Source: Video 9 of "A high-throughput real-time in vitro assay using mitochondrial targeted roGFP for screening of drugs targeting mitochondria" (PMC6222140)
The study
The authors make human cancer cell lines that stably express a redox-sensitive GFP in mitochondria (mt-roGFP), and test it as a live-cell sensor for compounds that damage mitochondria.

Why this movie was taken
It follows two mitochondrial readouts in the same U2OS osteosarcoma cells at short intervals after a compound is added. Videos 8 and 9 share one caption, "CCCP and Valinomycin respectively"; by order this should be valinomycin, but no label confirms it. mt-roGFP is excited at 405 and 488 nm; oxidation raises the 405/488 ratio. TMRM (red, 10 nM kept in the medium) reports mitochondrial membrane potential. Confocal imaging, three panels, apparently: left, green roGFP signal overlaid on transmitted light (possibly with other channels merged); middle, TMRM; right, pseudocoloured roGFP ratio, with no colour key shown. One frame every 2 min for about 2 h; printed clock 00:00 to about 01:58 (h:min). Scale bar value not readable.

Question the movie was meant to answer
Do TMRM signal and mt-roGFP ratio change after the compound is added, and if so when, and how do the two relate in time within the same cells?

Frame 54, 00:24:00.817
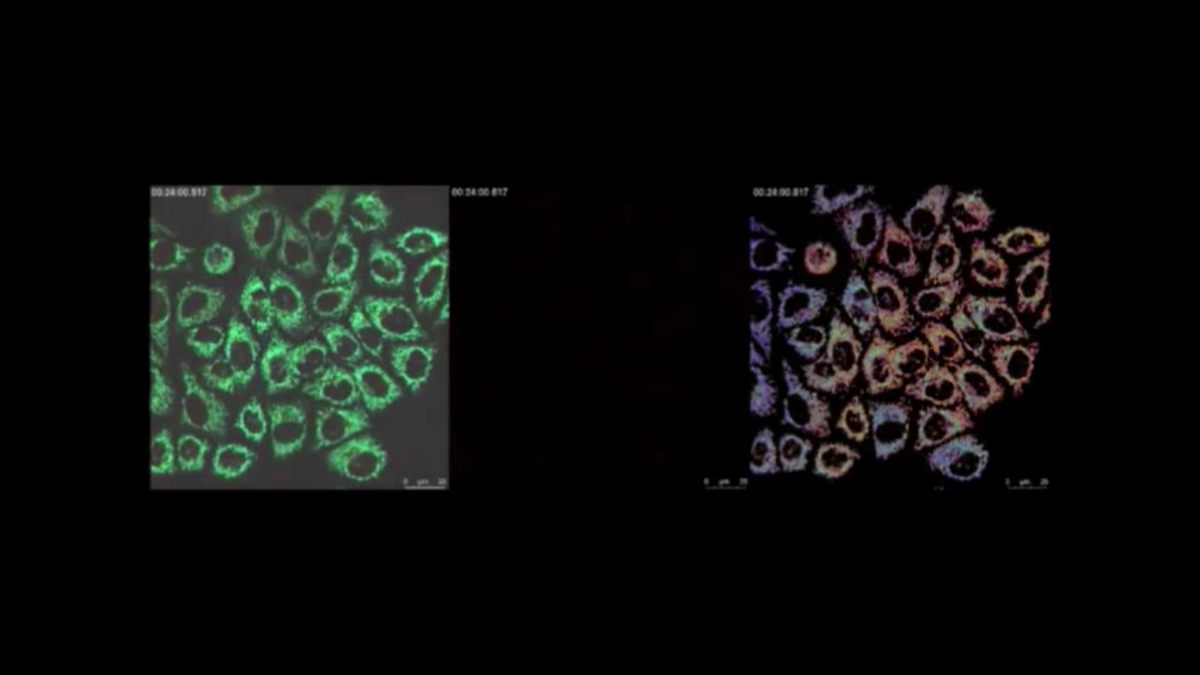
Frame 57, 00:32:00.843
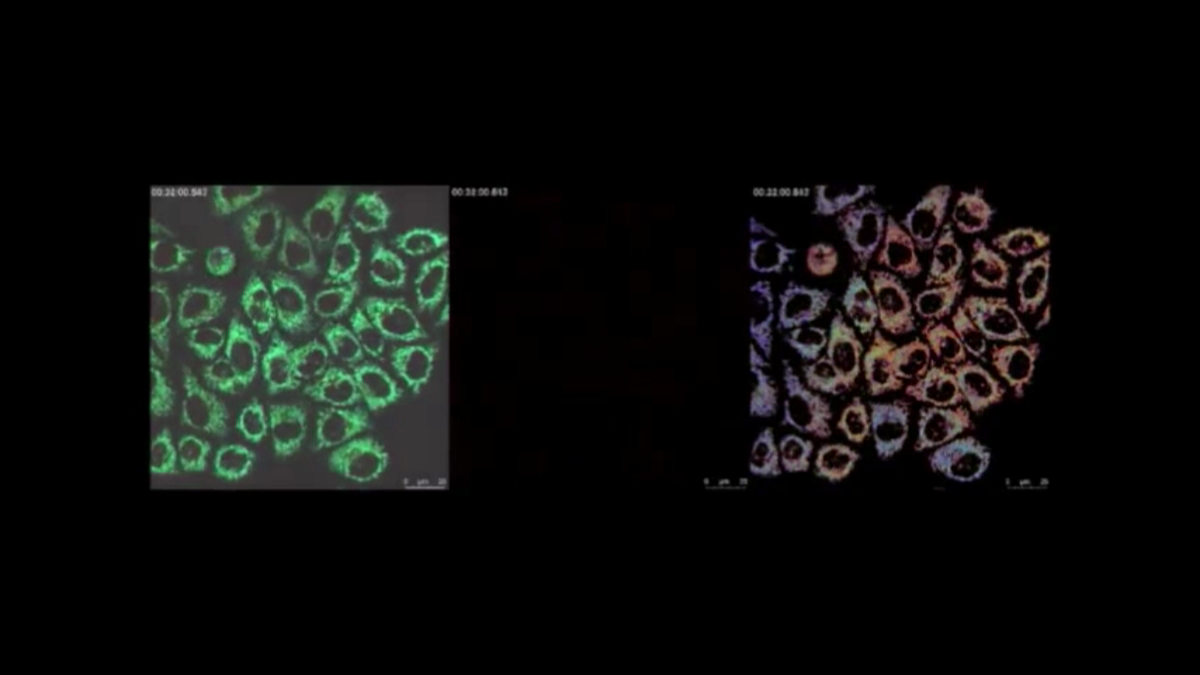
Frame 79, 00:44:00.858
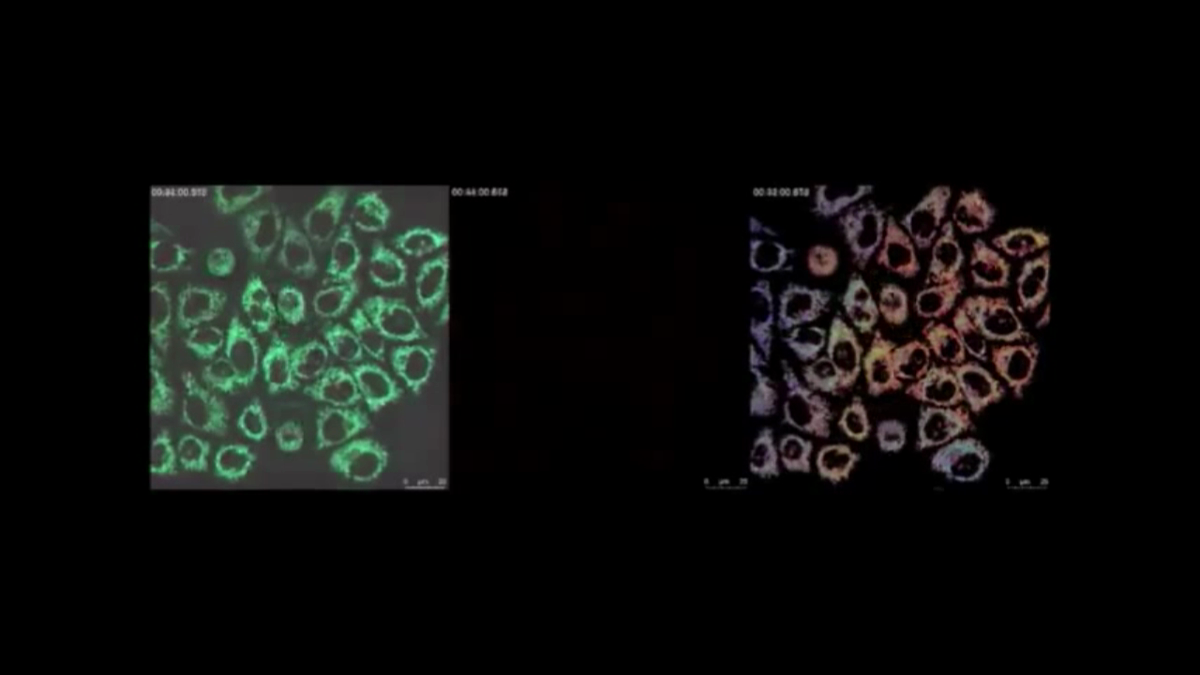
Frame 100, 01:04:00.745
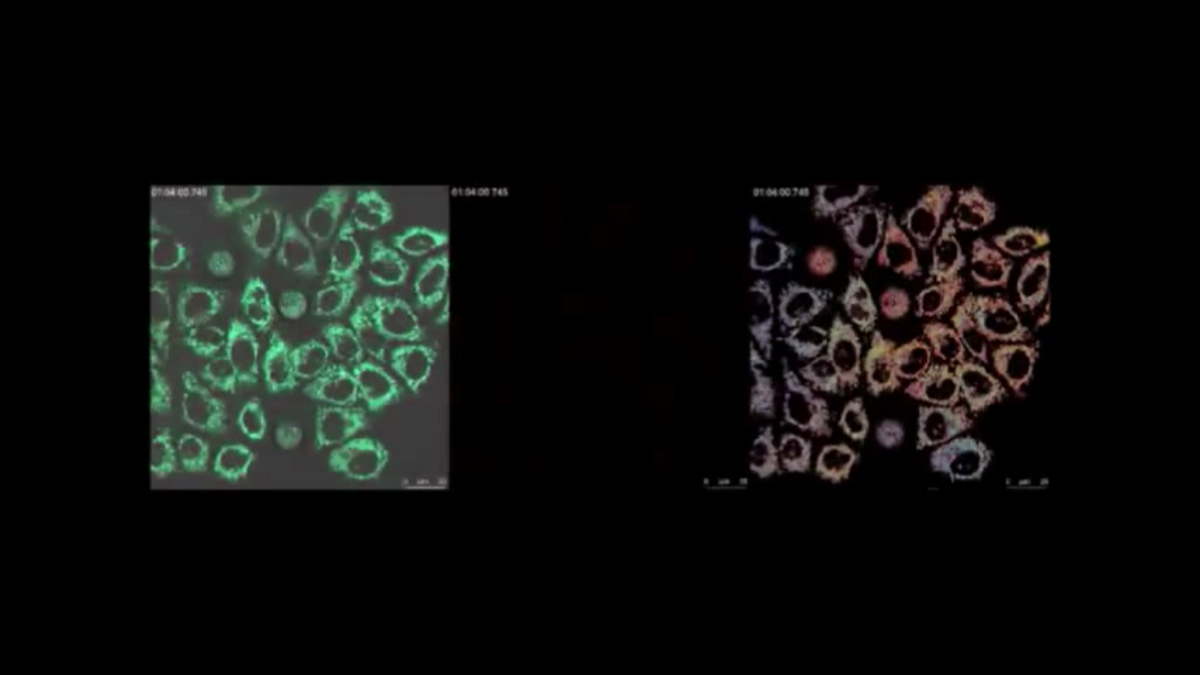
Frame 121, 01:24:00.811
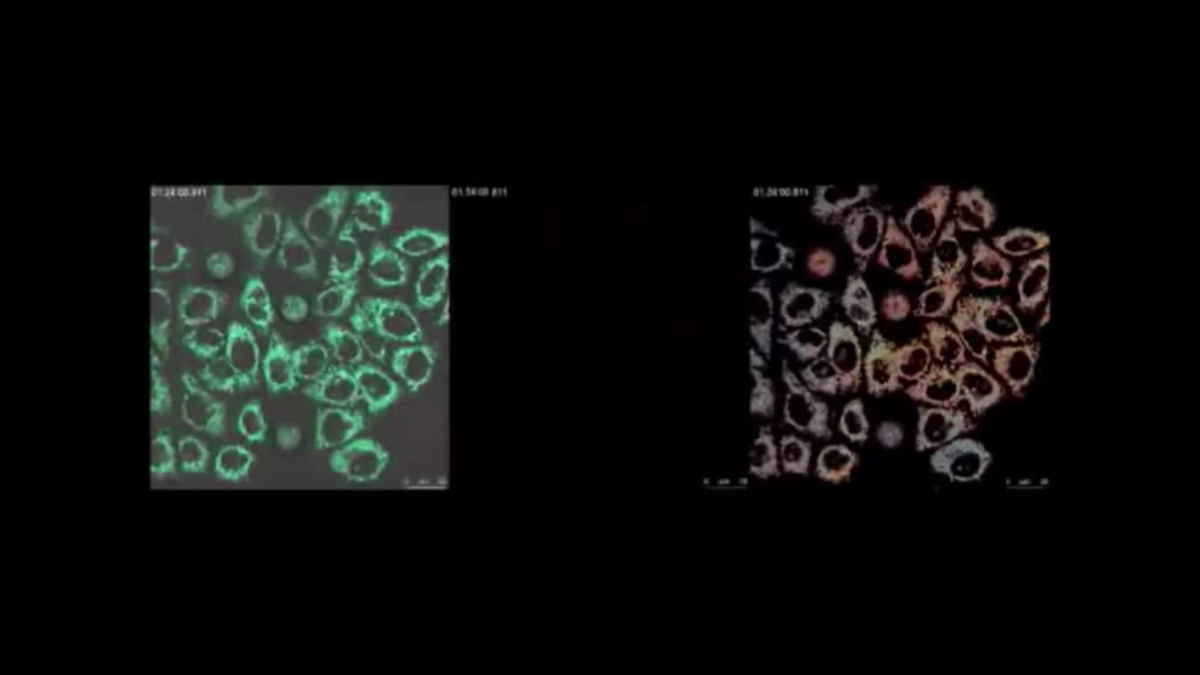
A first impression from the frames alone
Rounding may be mitotic entry followed by arrest, with no new entries after about 52 min. Seen: three of roughly 40 cells round cleanly (first by 24 min, lower by 32-44 min, central finished by about 52 min). They keep mt-roGFP, do not bleb, divide or respread, and no further cell rounds in the last hour. The first and lower cells each show a dark central bar or cleft soon after rounding, as a chromosome plate excluding mitochondria would. Inference: assuming a roughly day-long cycle, a few entries among about 40 cells in two hours is near expectation, so the earlier view that the rate favours injury is weak. Cells already committed in late G2 could enter mitosis without mitochondrial voltage but stall, while earlier G2 cells are held back. Energy or volume failure in a vulnerable few remains possible, and the absence of later roundings could be chance with so few events.

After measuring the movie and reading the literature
Rounded cells may be stuck in early division
After a mitochondria-depolarising drug is added, three of about 38 cancer cells round up smoothly and none divides, bursts or flattens during the 60 to 94 minutes they are then watched; this looks more like stalled cell division than early death, but no DNA marker or untreated control was filmed to prove it.

The decisive tests, a DNA or tubulin marker, a death dye and a vehicle movie, do not exist for this experiment. What follows is seen first, inferred second.

Seen: 3 of about 38 cells round smoothly. The film has only 21 distinct images. A is round by 24 min, B by 38, C by 52-58. None of the three divides, blebs or respreads by 118 min, so they stay round for at least about 94, 80 and 60 min. In Video 8, 1 of about 35 cells rounds at about 84 min and is followed for only 34 min.

Inferred: the best reading is mitotic entry, about 65%, then a stall. Count fits an unsynchronised culture: 1.8-2.2 expected here and 3.4-4.2 over both movies, against 3 and 4. Three of four rounders had large nuclei beforehand (ranks 26 and 24 of 30, 25 of 28), as late G2 would; the fourth was average (17 of 30), and the test is post hoc. B rounds while among the least oxidised cells, so oxidation is not required. In Video 2, round U2OS cells of about 25 µm, some with plates, become pairs by the next image, apparently an hour on; that is a different treatment and microscope, not a matched control.

Against it: the dark centre seen in all three cells fades. Darkest-to-mean intensity rises from 0.35 to 0.91 in A, 0.12 to 0.83 in B and 0.39 to 0.68 in C by 64 min. A held metaphase plate should not fill. Discs also shrink. Both are confounded by a focus step at 58-64 min, visible in both movies. A moves from nearly the least oxidised to the upper ranks just as it rounds, which suits injury. No cell is already mitotic at the start. Energy or volume failure therefore remains at about 28%, and light- or cooling-slowed mitosis at about 13%.

The claim that entries stop after about 52 min is not supported: chance alone gives none in the last 66 min with probability 0.30-0.38, and Video 8's cell rounds later. Held-back G2 cells are not shown.

The text read in the source paper covers potential, redox and death, not rounding; supplementary Figs S7 and S8 could not be viewed. Published work ties mitochondrial ATP to mitosis, yet rotenone and antimycin lowered voltage without segregation defects. What is left as new is small: four filmed cells, cause untested.

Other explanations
(a) Energy or ion/volume failure with detachment, or early apoptosis without blebs, in a few cells: ~28%. For: all 4 rounders come after depolarisation, discs shrink and holes fill, A oxidises sharply as it rounds; valinomycin moves potassium (established knowledge). Against: smooth shape and retained reporter for over an hour, B stays among the least oxidised, count fits the cycle, 3 of 4 nuclei large.
(b) Mitosis slowed by imaging light or cooling, not the compound: ~13%. For: no vehicle control; 0 of 4 rounders divides in two movies. Against: Video 2's cells divide, but on another microscope mode and hourly, so not a matched control.
(c) Lifting out of focus or other: ~7%. Cell outlines retract while neighbours hold shape, but focus drift does contaminate late hole filling and shrinkage.
(d) 'Earlier G2 cells held back after 52 min': not supported. Zero later has chance 0.30-0.38; all three in the first 52 min ~0.09; Video 8's event is at ~84 min.

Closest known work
Nearest opened: PMC13694716 (passages). NDUFA3 knockdown lowers mitotic membrane potential and causes chromosome errors in HeLa and MDA-MB-468; rotenone or antimycin lower potential and raise ROS without segregation defects. Same: mitochondrial voltage in mitotic cancer cells. Differs: no ionophore film found; it speaks against voltage loss alone derailing mitosis. Left as new: at most, 4 U2OS cells filmed rounding after TMRM loss without dividing.
PMC12550033 (abstract; opened by term search, no match): LDHB-fed oxidative phosphorylation sustains mitotic progression; so a stall without mitochondrial ATP is expected.
PMC7429963 (abstract only): mitochondria during paclitaxel arrest, reverse direction.
PMC7423972 (abstract only): mitotic rounding mechanics.
Ten searches, open titles and abstracts only, showed no paper filming valinomycin- or CCCP-treated cells rounding and stalling.

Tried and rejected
Entry cut-off at ~52 min: not supported. Oxidation as a general trigger: not supported because B stays low, though A's rise coincides with rounding; pseudocolour red fraction is only an ordinal proxy and fails if the colour scale is non-monotonic. Persisting plate: not seen, holes fill. Mitotic swelling: not testable, focus step at 58-64 min. C outline failed before 58 min and after 92 min. First nuclear script failed, fixed; one 78 px hole is a segmentation failure. TMRM as nuclear-envelope marker: too dim.

